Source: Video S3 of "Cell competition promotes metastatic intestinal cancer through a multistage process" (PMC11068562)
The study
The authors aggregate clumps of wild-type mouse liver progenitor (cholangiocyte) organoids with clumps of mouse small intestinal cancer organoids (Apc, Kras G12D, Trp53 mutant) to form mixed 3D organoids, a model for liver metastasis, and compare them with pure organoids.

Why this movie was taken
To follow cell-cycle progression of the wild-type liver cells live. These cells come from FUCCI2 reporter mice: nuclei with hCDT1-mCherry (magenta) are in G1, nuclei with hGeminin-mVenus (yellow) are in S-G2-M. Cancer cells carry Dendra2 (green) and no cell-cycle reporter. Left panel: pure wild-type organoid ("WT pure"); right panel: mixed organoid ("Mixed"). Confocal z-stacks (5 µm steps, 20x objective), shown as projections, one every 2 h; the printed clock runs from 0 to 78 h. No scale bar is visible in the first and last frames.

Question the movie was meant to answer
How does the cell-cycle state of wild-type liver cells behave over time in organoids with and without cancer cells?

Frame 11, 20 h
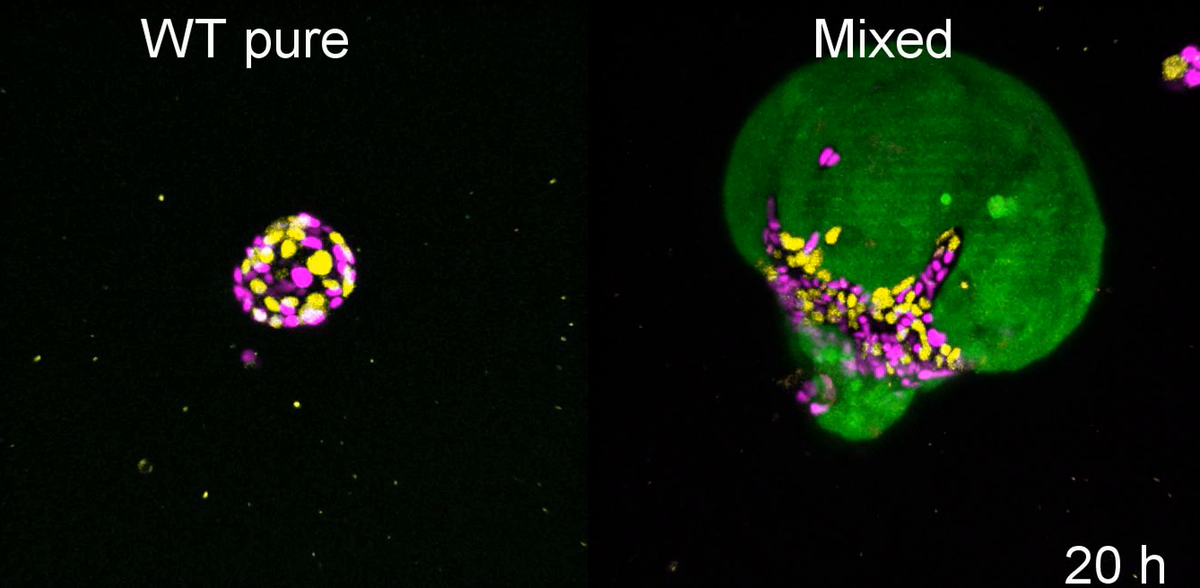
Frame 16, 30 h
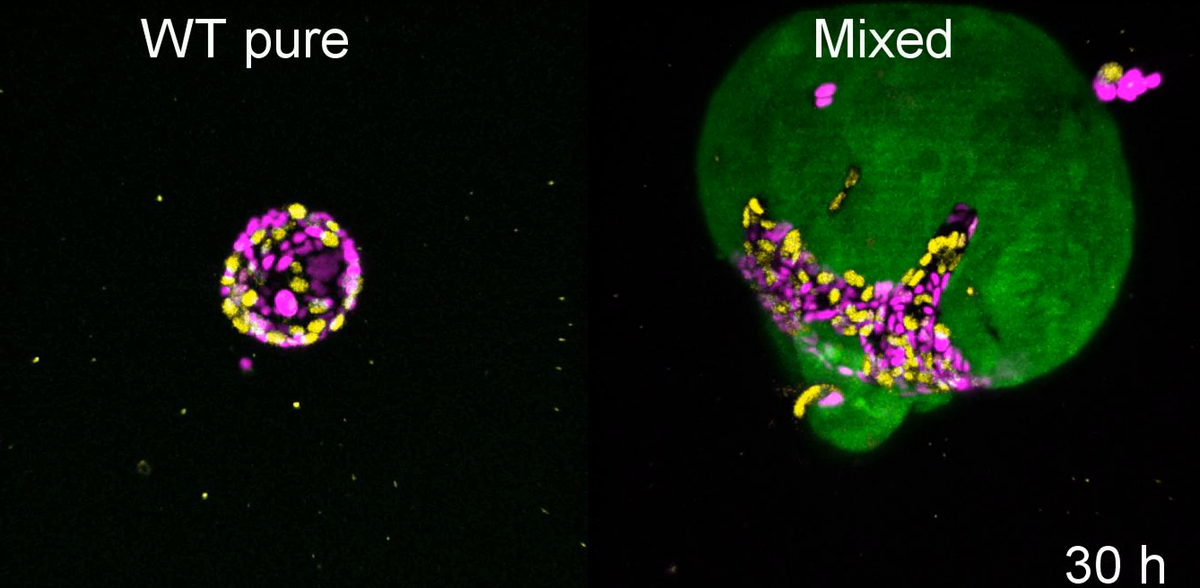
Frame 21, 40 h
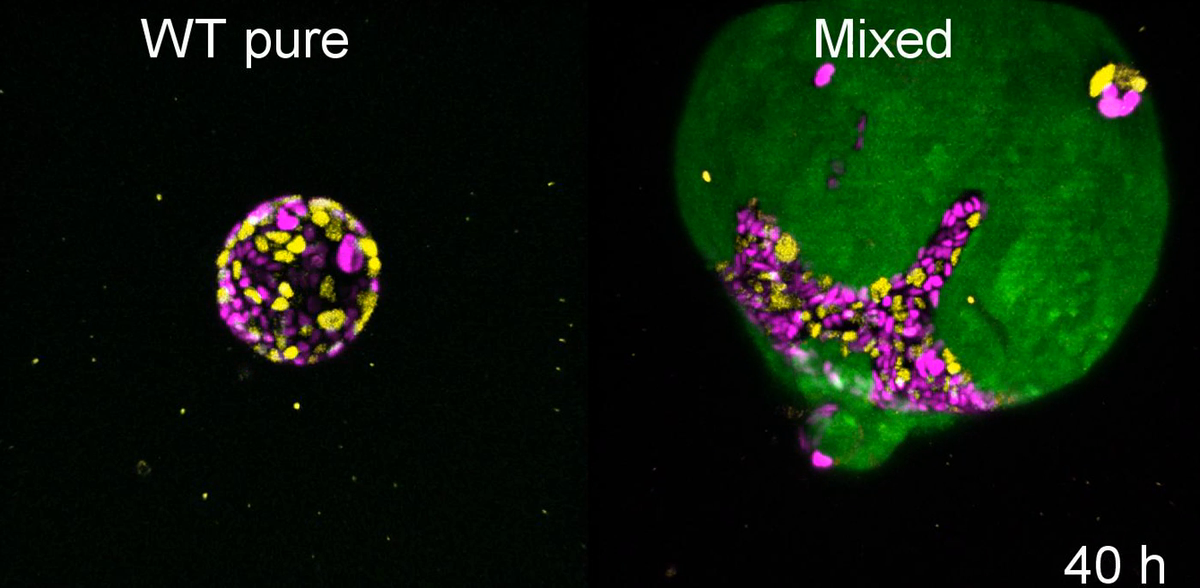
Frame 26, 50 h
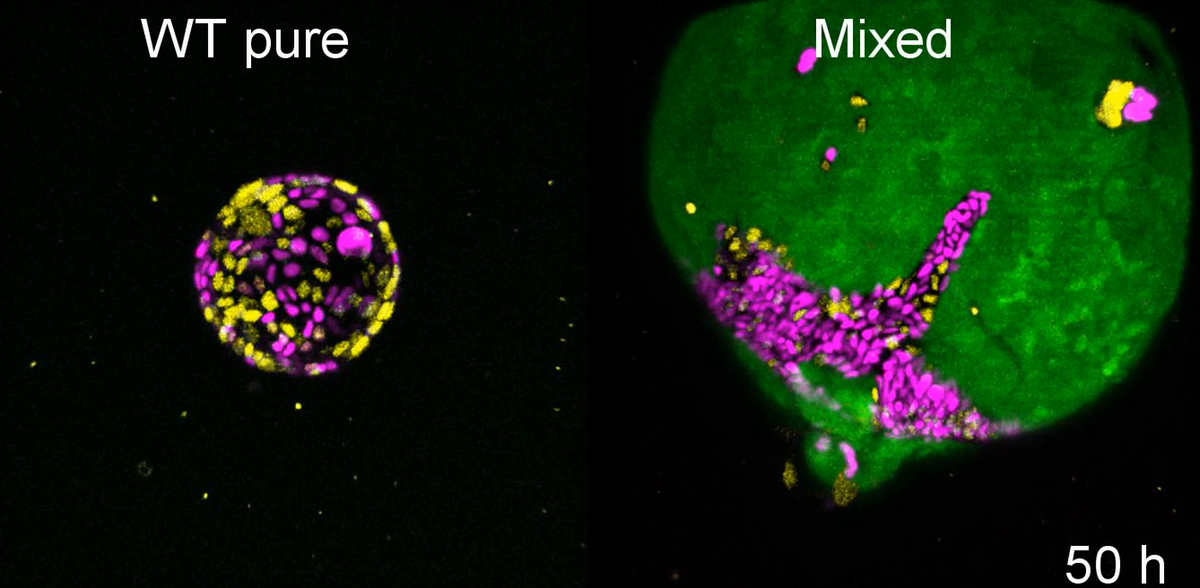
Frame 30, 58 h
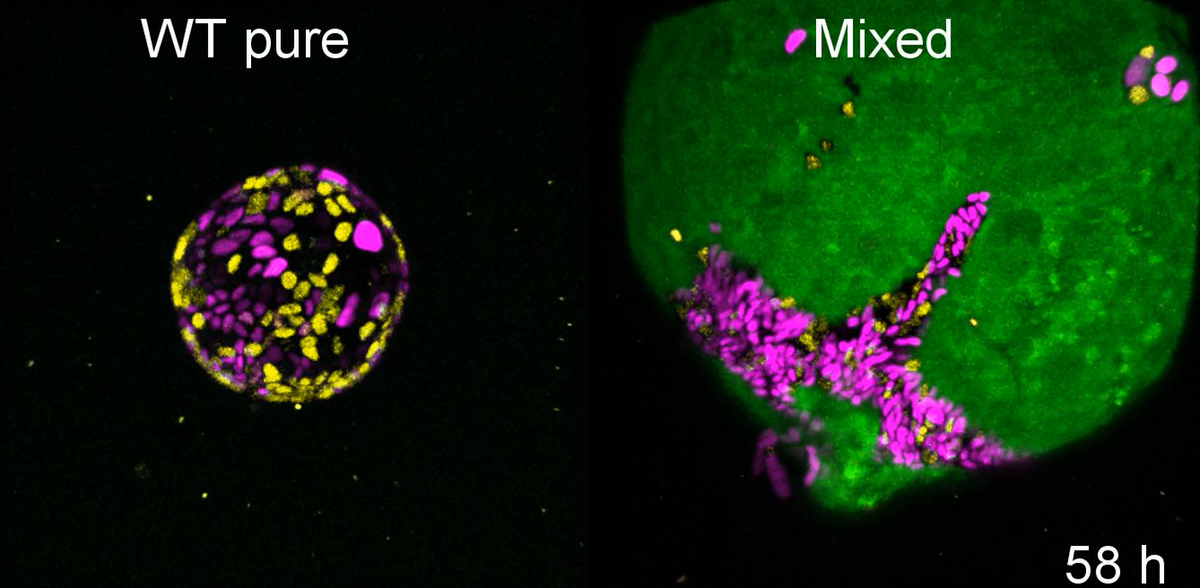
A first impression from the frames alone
A small wild-type cavity repeatedly opens and collapses, keeps cycling, then joins the G1 band. Frames: a few wild-type nuclei outline a round, Dendra2-poor space that looks open at about 42 h and 56-58 h, and compact at about 34 h and 54 h. It draws in at 64-66 h and is absorbed into the band by about 70 h. Its nuclei are long, curved and large, and hGeminin keeps appearing among them (42-52 h, 56 h, 62-68 h) while the adjacent band is mostly hCDT1-positive. After absorption almost no hGeminin remains. Knowledge: small epithelial cysts can swell, rupture and reseal, and stretching can promote S-phase entry through YAP or Piezo1. Inference: this may be a wild-type microcyst with its own lumen whose stretch cycles keep cells proliferating until they join the packed band. It would act as an internal control, with the same organoid and medium but a different mechanical state. Turning of the structure in projection could mimic some openings.

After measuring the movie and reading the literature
A small liver-cell cyst keeps cycling beside tumour
In one mixed liver–cancer organoid, a tiny ring of normal liver cells on the edge grew steadily and kept re-entering the cell cycle for about 56 hours while most of the packed liver cells nearby stopped, and it was then drawn into the organoid; its apparent repeated collapse is mostly nuclei becoming too dim to see.

Normal liver cells mixed with intestinal cancer cells become packed and stop dividing; that is the source paper's message. In Video S3 a small group of normal cells at the lower edge behaves differently. The first reader proposed a cyst whose repeated swelling and collapse keeps its cells dividing. There is one such group in the one movie with a cell-cycle reporter, and no 3-D data, lumen marker or packing measurement, so no cause can be tested.

The group is real and present from the first frames: a few nuclei form a ring against a small cancer bulge. It does not open and collapse repeatedly. At 34 h and 54 h some nuclei carry little reporter; stretching the contrast reveals dim hCDT1 arcs that complete the ring, and the diameter at 54 h changes from 45 to 74 pixels with threshold alone. Measured with a low threshold the outline grows from 33 to 80-88 pixels over 60 h, with mostly small dips. The large fall, at 62 to 64 h, comes as the ring is drawn inward. A larger ring never precedes more S-phase nuclei. The stretch-cycle idea is not supported.

What survives is narrower. Geminin waves start at or before 0 h and at 22, 42 and 62 h, a rhythm close to the pure normal organoid. Ring and band begin with equal geminin shares; at 42-66 h they hold 0.27 and 0.09, against 0.50 in the pure organoid. The ring lies at the 88th-99th percentile of equally sized band windows in 8 of 8 frames from 42 to 56 h, and the pooled difference holds when thresholds change or overlapping pixels are counted.

Several results speak against a strong reading. Only 1-3 geminin nuclei make up the 42-56 h wave. The fourth wave reaches just 0.21, so the ring may be slowing before it merges. The thin arm of the band is intermediate at 0.15. Packing does not predict geminin inside the band, and a separate normal cluster loses geminin after 56 h without merging. I infer, at about 50%, that a protruding microcyst avoids packing and arrests later. Better access to medium or small numbers remain possible.

That joining the band stops the cells is not shown: geminin persists at 68-70 h and is absent at 72-78 h, when a trough is due.

I found no mention of this group in the paper. Fig 3H' shows the ring unmarked, and its 78 h panel looks like the 52 h image, which hides the absorption. A vesicle is also absorbed in Video S2, without a cycle reporter. Growth, size oscillation and fusion are known in organoids. This is a modest hint for an internal control.

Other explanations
1. Inflation-collapse cycles whose stretch drives S phase (first reader): about 5%. For: small epithelial organoids do oscillate in size (PMC7903752), and one real contraction at 62-64 h is possible. Against: the 34 h and 54 h collapses vanish at low threshold; ring-size residual against geminin share gives rho -0.23 (p 0.20) at no lag and -0.27, -0.46, -0.09, -0.06 at 2-8 h lags, never positive.
2. Turning or out-of-plane motion as the sole cause: about 10%. It can explain frame-to-frame changes in visible nuclei but not the more than twofold growth of the outline.
3. Small numbers: a few related cells that happen to arrest later than the band average: about 20%. For: 1-3 geminin blobs per frame, weak last wave. Against: four recurrences and 8 of 8 high frames, though successive frames are not independent.
4. Protection by something other than low packing, such as better access to medium or matrix or less cancer contact: about 15%, partly overlapping with the best explanation. The movie cannot separate them. The ring lies against the cancer bulge in projection throughout, but real contact cannot be verified. Band spacing does not differ between geminin and CDT1 nuclei (10 of 10 frames p > 0.05), though band segmentation is poor because it is saturated and dense.
5. Arrest caused by joining the band: not shown. Geminin remains at 68-70 h (400 and 220 px) and is zero at 72-78 h, but earlier troughs lasted 4-10 h and the next wave would be due at about 82 h, after the movie ends; the weak fourth wave suggests slowing had begun earlier.

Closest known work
Nearest for the cell-cycle part: the source paper PMC11068562 (opened by sections): same movie, same compaction-arrest model; it does not describe a spared ring. Nearest for the cyst part: PMC7903752 (opened by passages): live pancreas and cholangiocarcinoma organoids with size oscillation and fusion, where touching monolayers open and join; no mixing with cancer. PMC12238380 (opened by passages): lumen fusion in MDCK, pancreatic and epiblast systems, pressure-driven in the first two. Seen as abstracts only: PMC4848481 (compaction kills scrib cells through p53), PMC10530101 and PMC12571905 (stretch promotes division through Piezo1; crowding leads to extrusion), PMC8278394 (same group, intestine). What is left as new: one unreported example of a WT ring on a competing organoid that cycles later than the band. My search was limited to 7 queries.

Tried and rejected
Repeated open-collapse cycles: mainly a display threshold effect. Stretch followed by S phase at 2-8 h lags: never positive. Packing as predictor of geminin inside the band: no difference. Band geminin low only because magenta overlap hides yellow: tested by counting white pixels; ring 0.275 against band 0.108, so not the explanation. Clearly larger or flatter ring nuclei: modest and mixed. Loss of geminin after absorption as proof of arrest: rejected, it falls in an expected trough. Conversion to µm: the Fig 3H' bar gives about 0.41 µm per pixel and implausibly small nuclei, so sizes stay in pixels.

